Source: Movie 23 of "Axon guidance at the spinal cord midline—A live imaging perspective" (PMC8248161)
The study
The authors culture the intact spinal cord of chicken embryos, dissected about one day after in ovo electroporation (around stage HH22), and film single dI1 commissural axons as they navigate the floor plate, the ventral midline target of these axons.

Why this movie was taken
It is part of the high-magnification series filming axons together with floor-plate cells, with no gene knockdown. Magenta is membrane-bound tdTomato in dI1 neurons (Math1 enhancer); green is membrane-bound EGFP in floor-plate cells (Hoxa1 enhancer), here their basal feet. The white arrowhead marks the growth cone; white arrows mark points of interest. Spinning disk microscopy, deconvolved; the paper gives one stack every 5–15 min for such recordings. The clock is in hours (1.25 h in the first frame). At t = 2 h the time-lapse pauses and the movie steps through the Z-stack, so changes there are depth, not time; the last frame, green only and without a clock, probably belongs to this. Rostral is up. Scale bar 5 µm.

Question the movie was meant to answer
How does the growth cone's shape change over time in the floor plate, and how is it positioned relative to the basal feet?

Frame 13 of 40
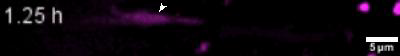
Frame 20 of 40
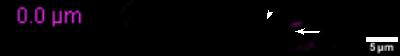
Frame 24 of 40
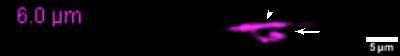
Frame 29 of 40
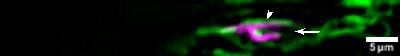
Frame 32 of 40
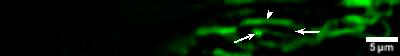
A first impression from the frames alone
The growth cone's caudal prong hooks around a small floor-plate profile, as if grasping or straddling a basal foot. Seen: the caudal prong's distal end appears first as a separate patch (3-4.5 µm), a thin curved strand joins it to the body at 6 µm, and by 7.5 µm it is a thick hook. An EGFP profile of roughly 1.5 by 1 µm lies against the hook's inner curve and remains with tdTomato removed. Inference: the prong curls in three dimensions around a thin foot or foot branch, so the fork is shaped by an obstacle or an adhesive grip rather than being a free split. Established: chick basal feet split into pillars and growth cones pass between them; commissural axons and floor-plate cells interact through contactin-2/axonin-1 and NrCAM. The EGFP profile could also be a floor-plate protrusion pushed into the growth cone.

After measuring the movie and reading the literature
Forked axon tip straddles a floor-plate foot
In the one forked nerve-fibre tip that could be examined, crossing the midline of the chick spinal cord, a small piece of a floor-plate cell's foot lies in the base of the fork; the paper already marks this with an arrow, and whether the tip grips the foot could not be tested.

What cannot be tested comes first. Nothing here shows that the foot causes the fork or that the growth cone grips it: EGFP is given in one plane, at one time, for one growth cone.

Commissural axons cross the chick floor plate between the flattened basal feet of floor-plate cells. In this movie one growth cone forks at 2 h and is a single shaft again afterwards. The first reader saw a caudal prong like a hook, with a small floor-plate profile in its crook.

That observation holds in this 1 of 1 fork. In depth, the prong appears as a separate distal patch, is joined to the body by a thin strand at 6 µm, and becomes a thick U at 7.5 µm, the plane used for the overlay (correlation 0.993). The EGFP profile measures about 1.4-1.7 by 0.9-1.1 µm and lies at the closed end of the cleft. It is not bleed-through: the brightest tdTomato pixels carry a median EGFP of 25 against a profile peak of 217, and the channels correlate at -0.20 inside the growth cone. It overlaps the hook's inner wall, so contact is likely but unresolved.

The interpretation is partly supported. A floor-plate structure does lie in the fork. Placing the fork outline at 74 spaced positions in the same plane, 14 enclose a profile above 120 and 3 one as bright. Against a special relation, the cleft as a whole is no greener than the growth cone's own footprint (48 against 47). Chance enclosure in dense tissue is therefore not excluded. A sloping prong is not proof of curling, and a protrusion pushed into the growth cone remains possible, as Movie 22 shows one touching a growth cone before entry. Movie 16 has a similar fork but no floor-plate label, so repetition could not be tested in the five movies opened.

The paper already reports the finding. Figure 11l marks the same profile in the same growth cone with a yellow arrow, and the text and legend say that feet lie between the two branches. Figure 10k,l show the splitting alone; the Figure 13 cartoon leaves the fork out. Splitting is counted in 80% of 116 crossing growth cones, but no count of forks with feet was found. The nearest independent paper, Ducuing et al. 2020, shows growth cones infiltrating between floor-plate pillars, and transient splits that become commoner with mutated PlexinA1.

What is left as new is the grip or causal role, which needs both channels in every plane, faster imaging and many forks.

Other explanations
1. tdTomato bleed-through or axon-derived green. Against: brightest tdTomato pixels carry little EGFP and the correlation is negative. Under 5%.

2. Real foot, but enclosed by chance, the fork being a free split. For: 19% of spaced and 27% of dense positions enclose a profile above 120, and the cleft overall is not enriched; a similar fork in Movie 16, where feet are unlabelled. Against: 4% for one as bright. About 40%; compatible with straddling and not excluded.

3. A floor-plate protrusion pushed into the growth cone rather than a standing foot branch. For: feet send dynamic protrusions; a protrusion touches a growth cone before entry in Movie 22; the profile overlaps the inner wall. About 25%; one plane cannot separate them.

4. Adhesive grip or three-dimensional curl. For: the prong changes depth. Against: no EGFP shown above or below it, and the prong is gone by the next frame. Under 10%.

5. Trapped EGFP membrane or debris. Not excluded; about 5%.

These overlap and do not sum to one.

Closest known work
PMC8248161 (source, opened): the same event in the same images with the same reading. Different: no claim of grip, no chance test.

PMC7775108 (Ducuing et al. 2020, opened in passages), nearest independent paper: chick floor-plate cells end in ramified pillars forming corridors; Math1-mbTomato growth cones infiltrate between Hoxa1-GFP pillars; split growth cones are 9% with wild-type PlexinA1 and 49% with Y1815F, judged transient. Different: in the passages read, no fork enclosing a foot, and splitting is tied to SlitC-PlexinA1.

Yaginuma 1991, Campbell and Peterson 1993 and Yoshioka and Tanaka 1989: seen only as cited.

Left as new: only the unproven grip or causal role, and the descriptive chance test on one plane.

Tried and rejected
A first EGFP-tdTomato correlation used a mask that removed nearly all bright growth-cone pixels, with part of the hook under the drawn arrow; replaced by the arrow-free overlay with the display colour subtracted. The first chance test had the same arrow problem and overlapping positions; repeated in a check.

Following the profile in time: EGFP at that place reads 121, 201, 61 and 79 at 1.75, 2, 2.25 and 2.5 h. Left and right tissue blocks give different drift and only maximum projections exist, so it was not used.

Movies 19 and 20: fixed tissue; the frames viewed show no growth cone forked around a foot. Movie 21 shows feet lying around axons, the reverse arrangement (wording). Movie 22's growth cone forks before entry, with a floor-plate protrusion at the tip and none seen inside a fork in the frames viewed.

Searches for bifurcation at obstacles and envelopment at the midline found nothing closer.

